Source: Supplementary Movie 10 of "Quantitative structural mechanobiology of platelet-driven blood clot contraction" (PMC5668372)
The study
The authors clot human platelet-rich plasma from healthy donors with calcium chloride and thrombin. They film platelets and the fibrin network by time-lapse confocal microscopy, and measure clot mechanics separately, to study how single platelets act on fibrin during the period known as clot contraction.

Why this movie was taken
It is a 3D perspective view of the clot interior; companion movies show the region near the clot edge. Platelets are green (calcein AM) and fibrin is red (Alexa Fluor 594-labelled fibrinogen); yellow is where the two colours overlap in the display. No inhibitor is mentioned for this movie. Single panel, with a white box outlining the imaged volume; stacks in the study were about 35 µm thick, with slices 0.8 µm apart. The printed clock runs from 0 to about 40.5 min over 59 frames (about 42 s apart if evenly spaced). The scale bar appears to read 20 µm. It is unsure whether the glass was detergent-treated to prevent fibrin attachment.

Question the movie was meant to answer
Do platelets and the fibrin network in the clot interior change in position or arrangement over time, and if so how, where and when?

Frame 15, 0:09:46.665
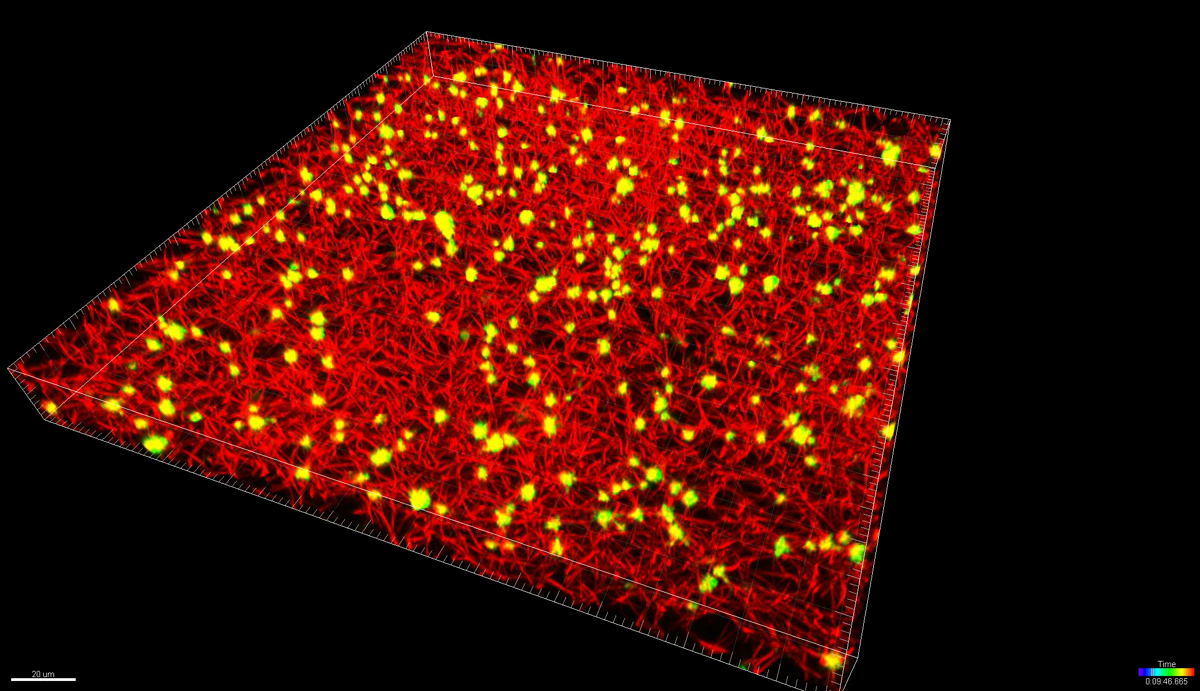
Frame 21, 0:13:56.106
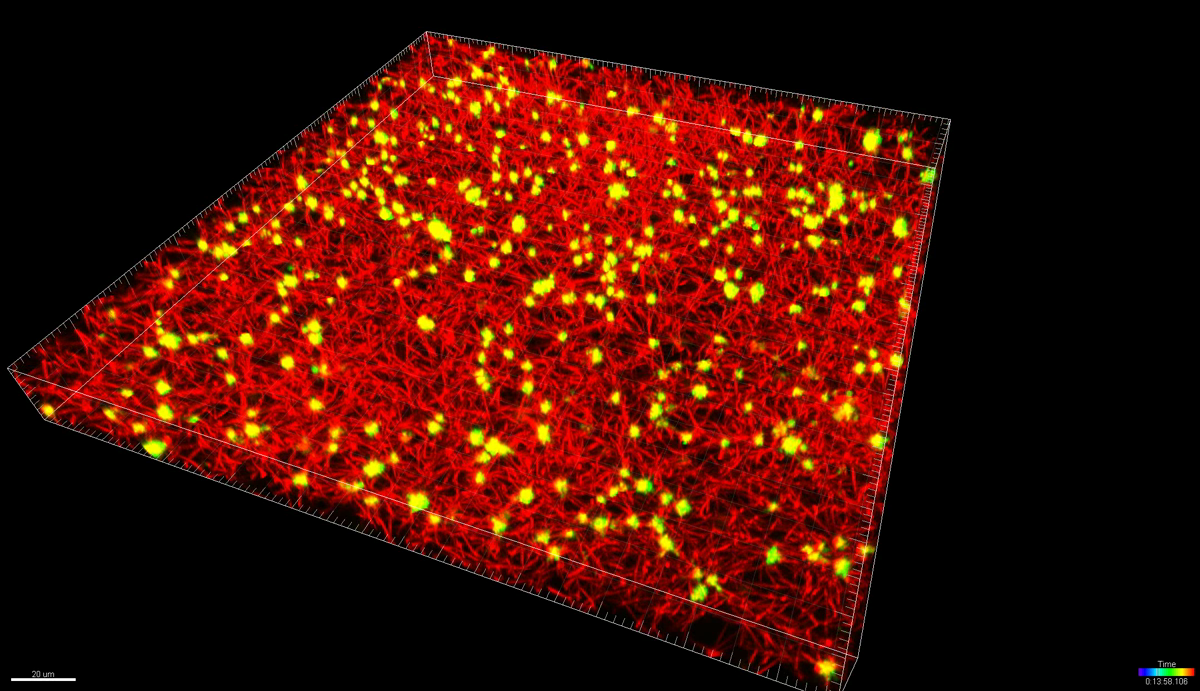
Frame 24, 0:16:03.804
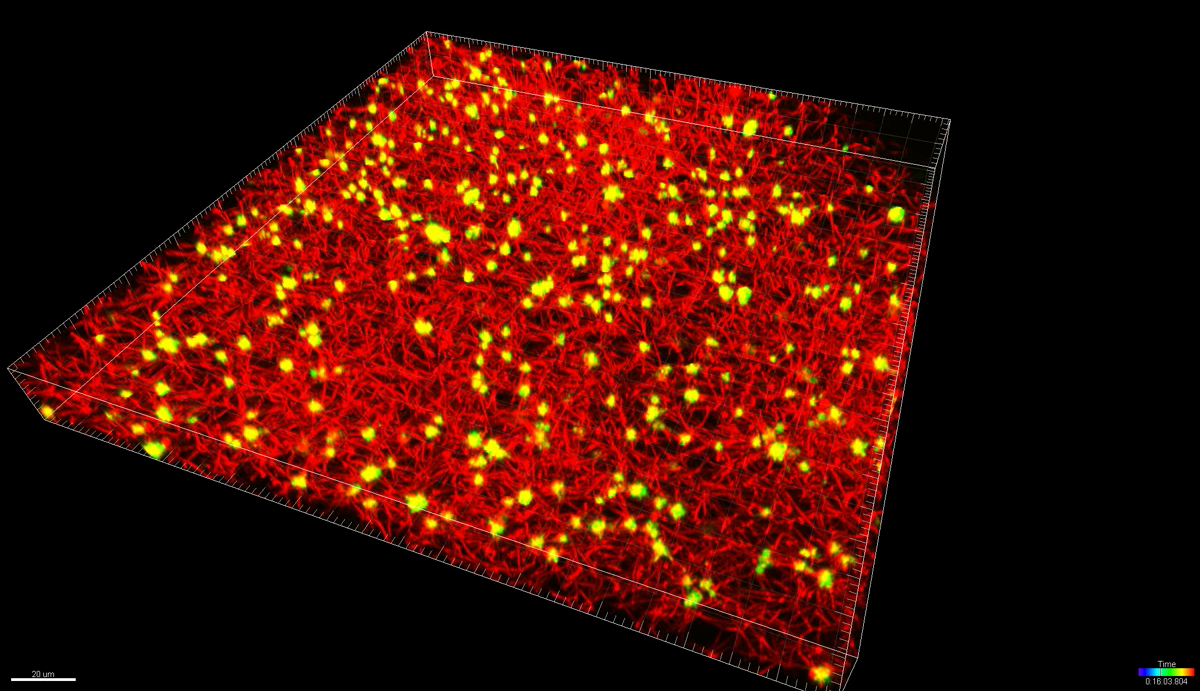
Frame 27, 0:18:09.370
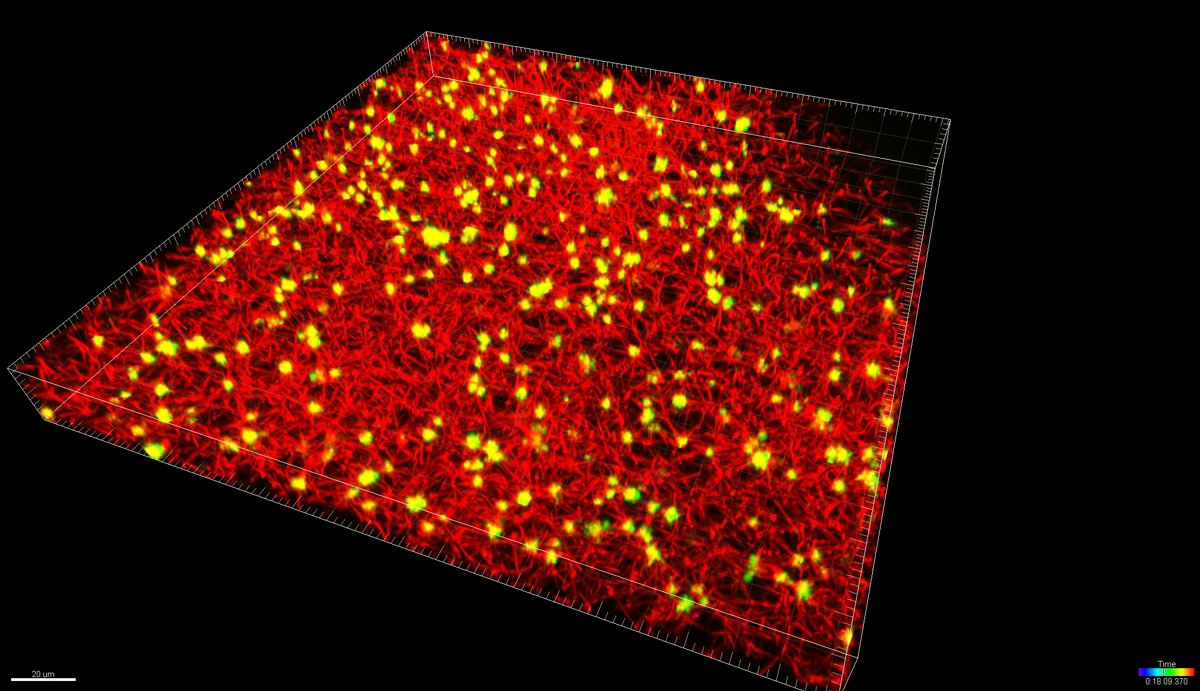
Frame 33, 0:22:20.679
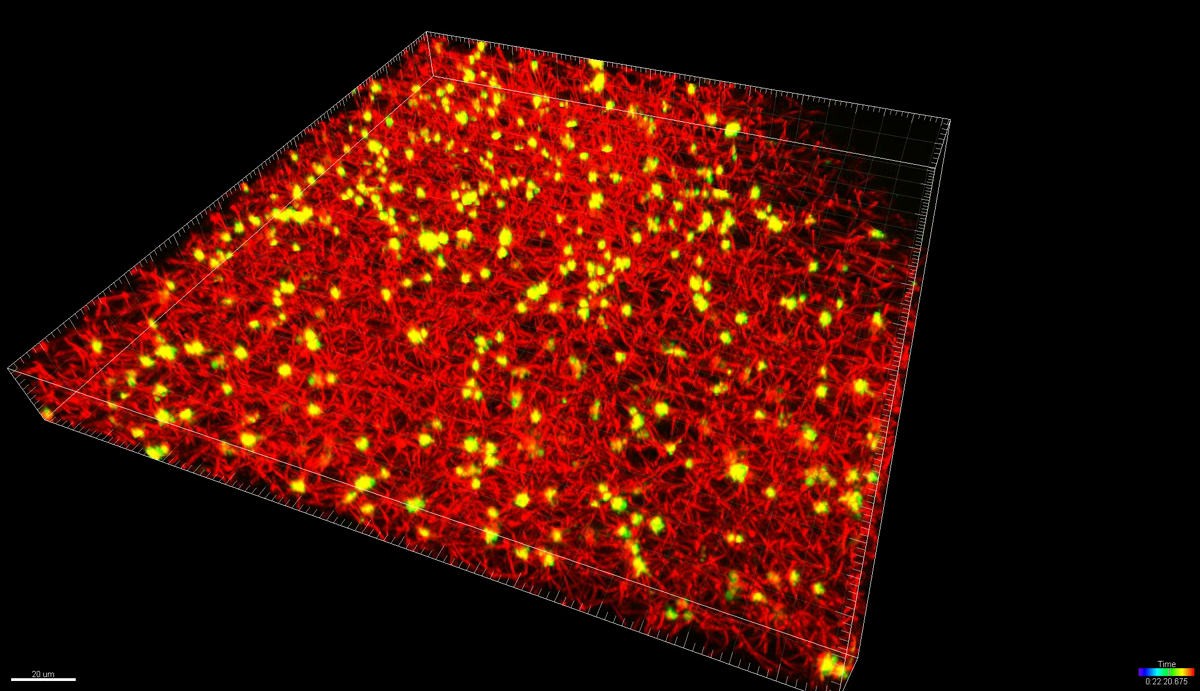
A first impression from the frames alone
Partial detachment of a pre-tensed network, with a burst of inward recoil that does not need any rise in platelet force. Seen: the corner holding a large platelet aggregate lifts and empties of both labels between about frames 19 and 25. Platelets in the right half move inward fastest around frames 24–27 and then slow, while front-left platelets hardly move. The earlier notes found an empty wedge below a clean slanting fibrin face. Known: platelets tense fibrin with actomyosin, and a tensed elastic gel recoils when an anchor fails. Inference: the speed of movement here reports loss of an attachment, so 'contraction kinetics' read from such movies may partly be adhesion-failure kinetics. The large aggregate at the corner could be where stress was concentrated.

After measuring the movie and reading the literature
Contracting clot peels off glass, then recoils
In one clot, the layer next to the glass lagged behind the layers above and then came loose progressively from one corner, with a burst of inward movement as it freed; the likely but untested cause is loss of grip on the glass rather than a surge in platelet force.

A clot shrinks because platelets haul on fibrin, but what it does also depends on what it is stuck to. In this clot, one of two in the files, the evidence suggests it came unstuck. The cause itself is untested: no tension was measured, and there is no inhibited edge movie or glass fiducial.

For the first 12 minutes the clot shears. In the side view of the same volume (Movie 11), top-layer platelets drift about 41 pixels along the face and floor ones about 10. The floor lags although the glass was Triton-treated to prevent attachment.

At frames 19-20 fibrin leaves the floor at one corner, beneath an overhanging face. The loss travels along the near face, in nearly perfect order at 28 of 38 sampled positions: frame 20 at the far right, 26 at x=700, 35 at x=400. Nine of the ten positions beyond stay attached. Floor platelets keep their slow pace until the front arrives, then jump several-fold or more, though with only 1-4 tracks per band. In the main view the regional peaks also come in sequence, at steps 21, 25 and 28, but step 25 is a simultaneous spike across the right side, so the first reader's 'frames 24-27' is a fair summary.

Drift and bleaching do not explain it. The leftmost strip slows, 1.31 to 0.94 to 0.42 pixels per frame, while the rightmost rises from 1.25 to 4.63; front-left fibrin stays bright. The slanted face persists when motion is slow. A later shift at frames 48-54 does look like drift.

The best account, at about 60%, is progressive adhesion failure under a sheared gel. A rise in platelet force is not needed: the left side does not speed up and rheometer stress climbs smoothly in other clots. Against it: right-side speed stays twice baseline afterwards, back-right speed rises just before the gap is visible, and the second clot (Movies 7-9) shows floor lag and sudden loss but the opposite tilt. The corner aggregate as stress raiser has no support. The lifted lip later sinks and the wedge partly refills.

Fig. 6a appears to show this volume (by eye) and Fig. 6d a similar burst, both called 'edge of the clot', though 6d's burst is about six minutes later on its axis. The authors model a free clot without a wall and told a reviewer there were no surface effects. Matrix recoil after adhesion failure is known in single cells (PMC6414652). What is left is a caution, from one clot, about reading edge speed as contractility.

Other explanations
1. The authors' reading: the lateral edge of an unanchored clot contracts past the field on Triton-coated glass, faster toward the edge (v~r^2). About 27% as sufficient. For: a real free edge appears, coated glass, speed highest at the edge, other clot's opposite tilt. Against: no reason for a floor layer at a quarter of top speed, an overhang, or a sudden local onset. The two overlap, since a freed contact line is a moving edge.
2. A burst of platelet force: about 7%. For: back-right speed rises just before the visible gap. Against: left strip slows; floor nearly flat until the front; smooth Fig. 4e stress. Not measured here.
3. Stage, focus or z-drift: about 3% for the burst. Against: left slows while right more than triples. The late shift at frames 48-54 does look like drift. No fiducials.
4. Bleaching, display gain or z-scan skew: about 2%. Against: red elsewhere holds or rises; slanted face persists when slow.
5. Flow, bubble or evaporation lifting the corner: about 1%, untestable, another form of attachment loss.

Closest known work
NEAREST, OPENED: PMC5668372 (source): plots the corner gap and an edge speed burst. What is left as new: floor lag, gap beneath an overhang, ordered floor loss, later re-settling, and detachment as the candidate cause.
PMC10449797 (opened, passages): same group of methods, Triton-coated glass described as unconstrained; model gives faster edges from net radial force. Same edge-fast pattern; no wall detachment in passages read.
PMC6414652 (opened, passages): cells stretch fibrous matrix, adhesion failure gives sudden matrix recoil. Same principle, single-cell scale, synthetic fibres.
Not opened (abstracts only): PMC6018151, free contractile actomyosin sheets contract from the boundary inward, a rival without adhesion failure; PMC10008632, contractile forces open a hole in a smooth-muscle sheet; PMC4222451, peeling of pre-tensioned tapes.
Five searches, none returning a contracting clot peeling from coated glass with recoil. PubMed Central only, so this is weak evidence of absence.

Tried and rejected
First tracker used wrong box corners and counted axis ticks as platelets; discarded. Second crashed on too high a threshold. Two-view triangulation not attempted because platelets overlap too heavily in the side view; all motions are projected pixels, so the top-floor lag mixes depth and perspective to some extent. Micrometre conversion not relied on: near-face scale would be about 0.2 µm/px, but box thickness then comes to about 20 µm, not 35 (inference). Corner aggregate as anchor: no evidence. My earlier statement that nearly the whole near face lifts was too wide: x=140-320 barely changes. My earlier 10-30-fold floor jump was too exact for 1-4 tracks. The assignment of Fig. 6d to this clot was too firm.

